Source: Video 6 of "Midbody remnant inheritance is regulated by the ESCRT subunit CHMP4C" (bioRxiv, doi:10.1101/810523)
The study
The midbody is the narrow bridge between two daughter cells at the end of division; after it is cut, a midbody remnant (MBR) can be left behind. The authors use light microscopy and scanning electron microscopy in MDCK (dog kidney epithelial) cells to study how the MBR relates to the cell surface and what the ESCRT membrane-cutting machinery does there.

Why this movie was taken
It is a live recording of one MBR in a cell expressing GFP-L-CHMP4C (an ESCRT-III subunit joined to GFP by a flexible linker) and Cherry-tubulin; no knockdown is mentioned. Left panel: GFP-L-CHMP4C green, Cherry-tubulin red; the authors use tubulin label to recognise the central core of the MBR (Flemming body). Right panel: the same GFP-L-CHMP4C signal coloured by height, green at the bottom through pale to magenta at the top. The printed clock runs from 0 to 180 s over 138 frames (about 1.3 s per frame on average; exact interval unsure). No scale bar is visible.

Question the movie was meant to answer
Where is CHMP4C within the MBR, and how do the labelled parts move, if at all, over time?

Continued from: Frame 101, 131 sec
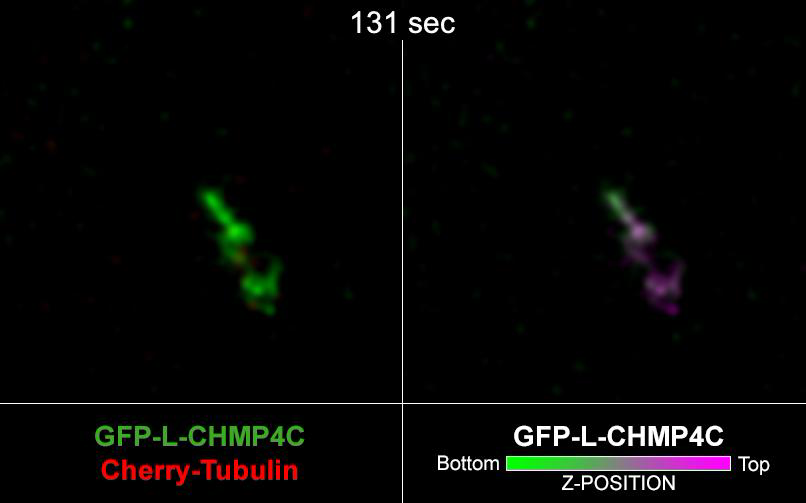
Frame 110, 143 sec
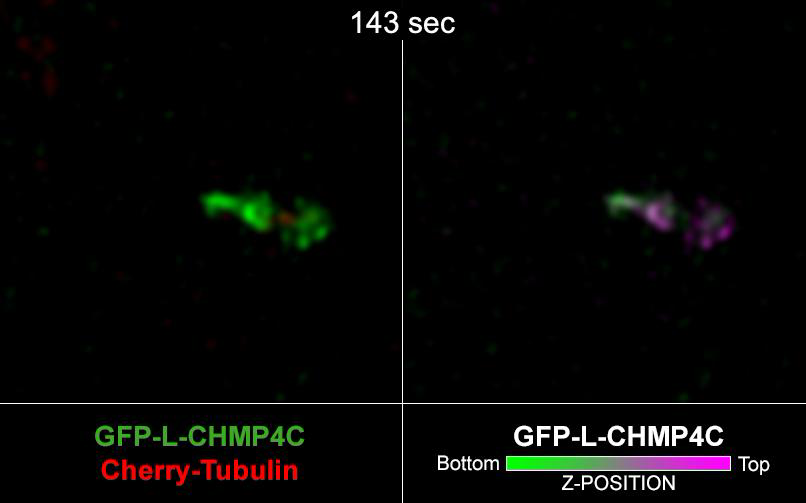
The remnant wavers, then jumps onward around its anchor in the same sense as the half-turn of 111 to 124 sec. It gives back about 30 degrees by 137 sec, with one brief reversal, hovers to 139 sec, regains nearly 20 by 142 sec, then sweeps roughly 55 degrees in about a second. The CHMP4C rod's low tip hardly moves. The core and upper pool now lie on the opposite side of the anchor from where they were at 115 to 117 sec, having come round by the far side, so the remnant has travelled about 235 degrees since 111 sec. A net turn this large makes flow or an active pull worth considering, but it comes as a few abrupt jumps separated by retreats, which random buffeting can also give.

The rod curves at 135 sec and is bent near its tip now, again suggesting a flexible stalk. In the quieter spell around 136 to 139 sec, tubulin in some frames overlaps the upper CHMP4C pool more than the gap, so some microtubules may extend inside that shell, although tilt could look similar. At 143 sec tubulin again lies between the flanking pools, and beaded CHMP4C surrounds a dimmer interior in the upper one, consistent with a membrane-lining shell.

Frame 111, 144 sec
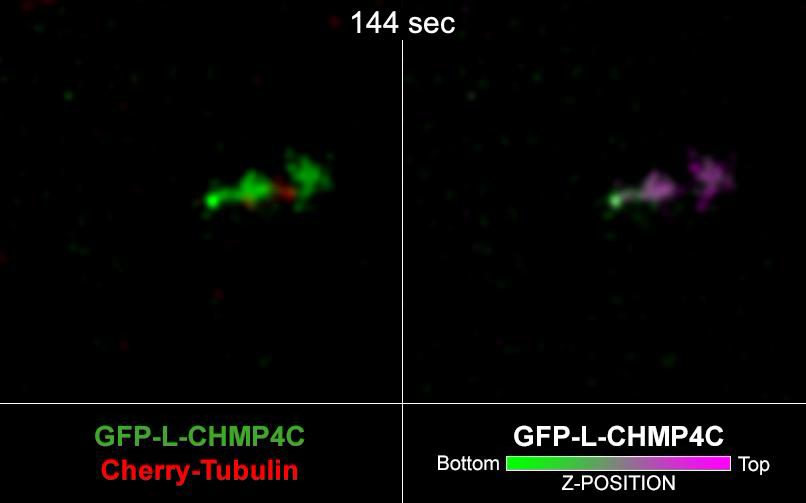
The remnant pivots about another 30 degrees around its low anchor in roughly a second, carrying on in the sense of the jump that ended at 143 sec. This extends the earlier half-turn: since 111 sec the core and upper pool have gone about 265 degrees around the rod's tip, which barely moves. A tether that lets them come three quarters of the way round must bend freely in every direction. It need not twist, because a flexible stalk can let its free end trace a circle. Two steps in one direction could be a brief gust or a bent stalk recoiling as well as chance.

The bend near the tip has straightened, and the lower CHMP4C is now a broad base beside the core, a thin, dimmer neck and a bright, low terminal knob. The knob's return, on the other side of the anchor from 111 sec, supports a separate ESCRT-III pool in the stalk at the attachment, although a stalk turning down toward the cell would also look bright end-on.

Tubulin stands out in the CHMP4C-poor gap, supporting ESCRT-III flanking the Flemming body. The upper pool's filled-in interior probably reflects a changed view, not redistribution.

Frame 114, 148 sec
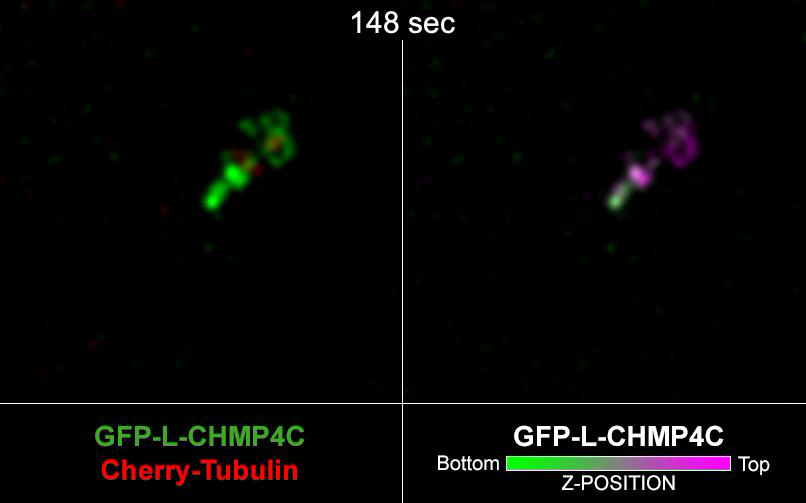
The remnant keeps going round in the same sense, sweeping about 30 degrees more around its low anchor. That makes nearly 120 degrees since 142 sec and about 300 since 111 sec, so it is closing on a full circle. The pace is uneven: a quick step by 145 sec, a slow spell to 147 sec, then another step. With the CHMP4C rod's tip nearly fixed and lowest, this again fits buffeting on a flexible stalk; a local current around the anchor would also turn it one way but should do so more smoothly. The remnant looks slightly shorter at 148 sec, probably because it tips upward.

Tubulin now forms a band across the gap between the flanking CHMP4C pools plus a separate spot inside the upper one, also visible at 147 sec. This strengthens the suggestion that some microtubules extend beyond the Flemming body into the shell, though tilt could overlay them. CHMP4C loops around that spot almost completely, as a membrane-lining sleeve seen partly end-on would.

The tip pool is now a blunt rod end rather than a knob, but a dimmer neck still separates it from the near pool at 147 and 148 sec. It remains distinct while moving with the rest, so the neck is no evidence of cutting.

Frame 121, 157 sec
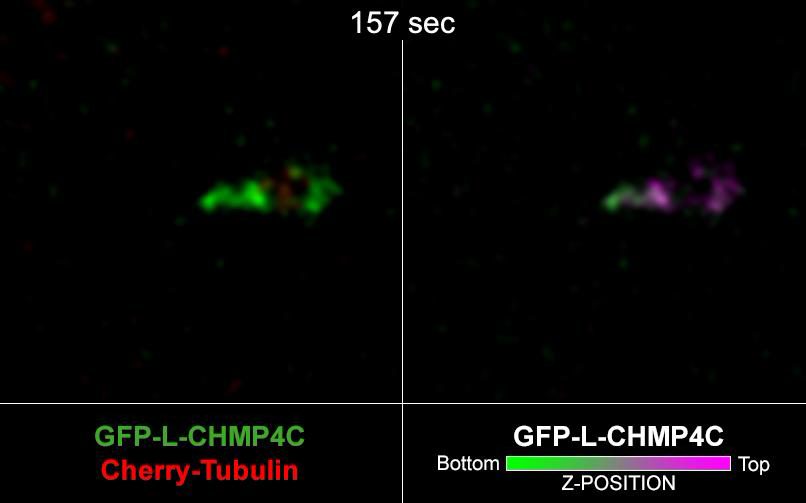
The remnant almost completes a circle around its low anchor, then swings back. The upper CHMP4C pool and tubulin core first retreat about 30 degrees by 151 sec, jump forward nearly 40 within about a second, and reach their farthest point at 153 sec. That is about 325 degrees round from 111 sec, near the upright pose of 44 sec approached from the other side. They then reverse, slowly at first, and fall about 60 degrees in two seconds to the nearly flat pose at 157 sec. The CHMP4C rod's tip stays nearly fixed and lowest throughout. Such quick reversals fit passive buffeting on a flexible stalk better than steady rotation, and make recoil of one bent stalk an insufficient explanation. A free end that can reach almost every side also shows that nothing on the surrounding surface blocks its path.

The remnant is slightly longer than at 148 sec, in keeping with the idea that it had tipped upward then.

Tubulin fills the CHMP4C-poor gap, keeping ESCRT-III on both flanks of the Flemming body. The tubulin spot inside the upper shell at 148 sec was not maintained in the following second, so microtubules extending there are less certain than I suggested; tilt or dim signal could explain it.

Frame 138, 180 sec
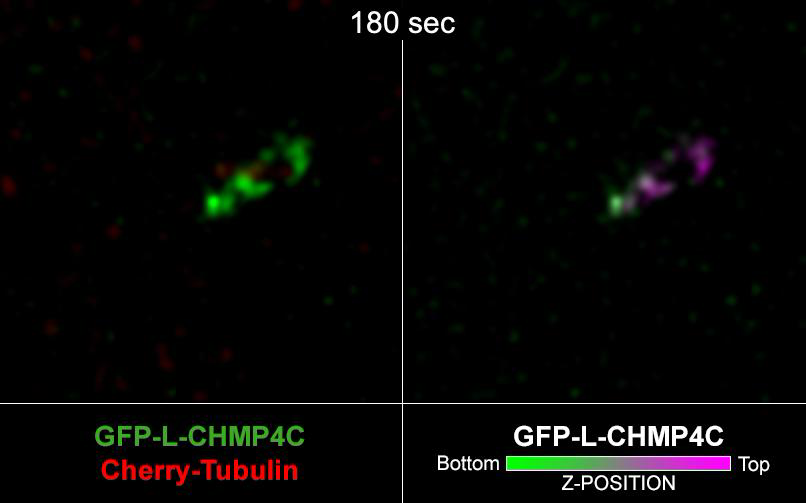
The remnant ends the recording as it began, tethered at its low end and still swinging both ways. The upper CHMP4C pool and tubulin core turn back nearly 40 degrees by 161 sec, recover by 165 sec, rise and fall again by about 25 degrees between 168 and 172 sec, then swing up roughly 30 degrees by 177 sec and hold near that angle. The remnant finishes about 260 degrees round from its first pose, having come by the far side, yet the rod's tip stays lowest and close to its original place. An anchor that holds through so many reversals favours passive buffeting on a flexible stalk, although the tether's membrane remains unseen.

At 165 and 168 sec tubulin fills the gap between the flanking CHMP4C pools, so ESCRT-III still sits on both sides of the Flemming body, with no lasting loss of either pool. At 180 sec a deep notch separates the tip pool from the near pool, as in many of the preceding ten seconds; it marks the boundary between two pools that still move together, not a cut. Tubulin has dimmed to about half its early level while CHMP4C has fallen less than a tenth. Bleaching of the Cherry label is the likelier cause, so neither the faint core nor its displaced look at 180 sec shows breakup. The stable CHMP4C pattern probably reflects a retained assembly, but subunit exchange and membrane continuity remain untested.

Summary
The midbody remnant is a leftover division bridge: a tubulin-marked Flemming body with CHMP4C on both flanks and a further CHMP4C pool at its low end. It behaves as a mechanically coherent body held at that end. At 0 s the lower CHMP4C narrows away from the core to the lowest point, while a broader pool lies higher on the other side.

The core and flanking pools swing around a pivot at or near the rod's tip, which wanders by only a small fraction of the remnant's length. Until 111 s the swings stay within about a quarter turn; one of the largest, about 60 degrees by 74 s, is mostly undone by 76 s. From 111 to 124 s the remnant turns about half a circle. It wavers there until 142 s, then continues in the same sense and by 153 s has gone about 325 degrees, almost a full circle. It falls back about 70 degrees by 157 s and ends at 180 s about 260 degrees round from its start. Successive steps show no consistent direction, and the same steps taken in random directions would often carry it as far. Passive buffeting on a flexible tether, probably a membrane stalk, therefore explains this best, though flow or brief pulls could contribute. No CHMP4C pool is lost and no cut is seen. Tubulin dims by about half, probably through bleaching.

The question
CHMP4C lies in three places: on each side of the Flemming body, and at the low tip beyond the near-side pool. A dimmer neck separates near-side and tip pools in most frames and is clearest in the last third (74, 86, 111, 144 and 180 s show it). The free-side pool is broader and cup-like (92, 113 and 130 s). The tip pool stays almost still, while the near-side pool, core and free-side pool sweep increasingly wide arcs around it (compare 0, 74, 131, 153 and 180 s), with some bending at 34, 99 and 135 s. So the movie shows an almost immobile pool at the anchor and mobile pools at the Flemming body rims. Filament arrangement, subunit exchange, the membrane at the attachment and the cause of the swinging remain unresolved.

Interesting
The separate tip pool may sit in an uncut stalk. Most MDCK remnants are reported to stay joined to the plasma membrane by a stalk, the uncleaved bridge arm, which contains CHMP4C; without CHMP4C the connection is cut and the remnant shed (PMC7873843). A fixed remnant in another recording of this study also shows a small CHMP4C spot in a tapering connection seen by electron microscopy. I am confident of the tip pool, less so that it holds off the second cut here. Long recordings with a membrane label, comparing normal and checkpoint-mutant CHMP4C, could test it.

The free end goes nearly all the way round, yet reads higher than the tip throughout. It traces a cone, so the stalk or nearby surface may limit tilt while allowing circling. A tubulin-labelled remnant from the same study, without labelled CHMP4C, also sweeps a volume that tapers to a point below, so the motion does not need the CHMP4C label. Controlled flow and actin perturbation would separate buffeting from cell-driven pulls.

CHMP4C persists for three minutes, perhaps as a stalled or stabilised ESCRT-III assembly. Persistence is clear; stability of individual subunits is a guess. Bleaching the tip and rim pools separately would measure exchange, and perturbing VPS4, which disassembles ESCRT-III, would test turnover.

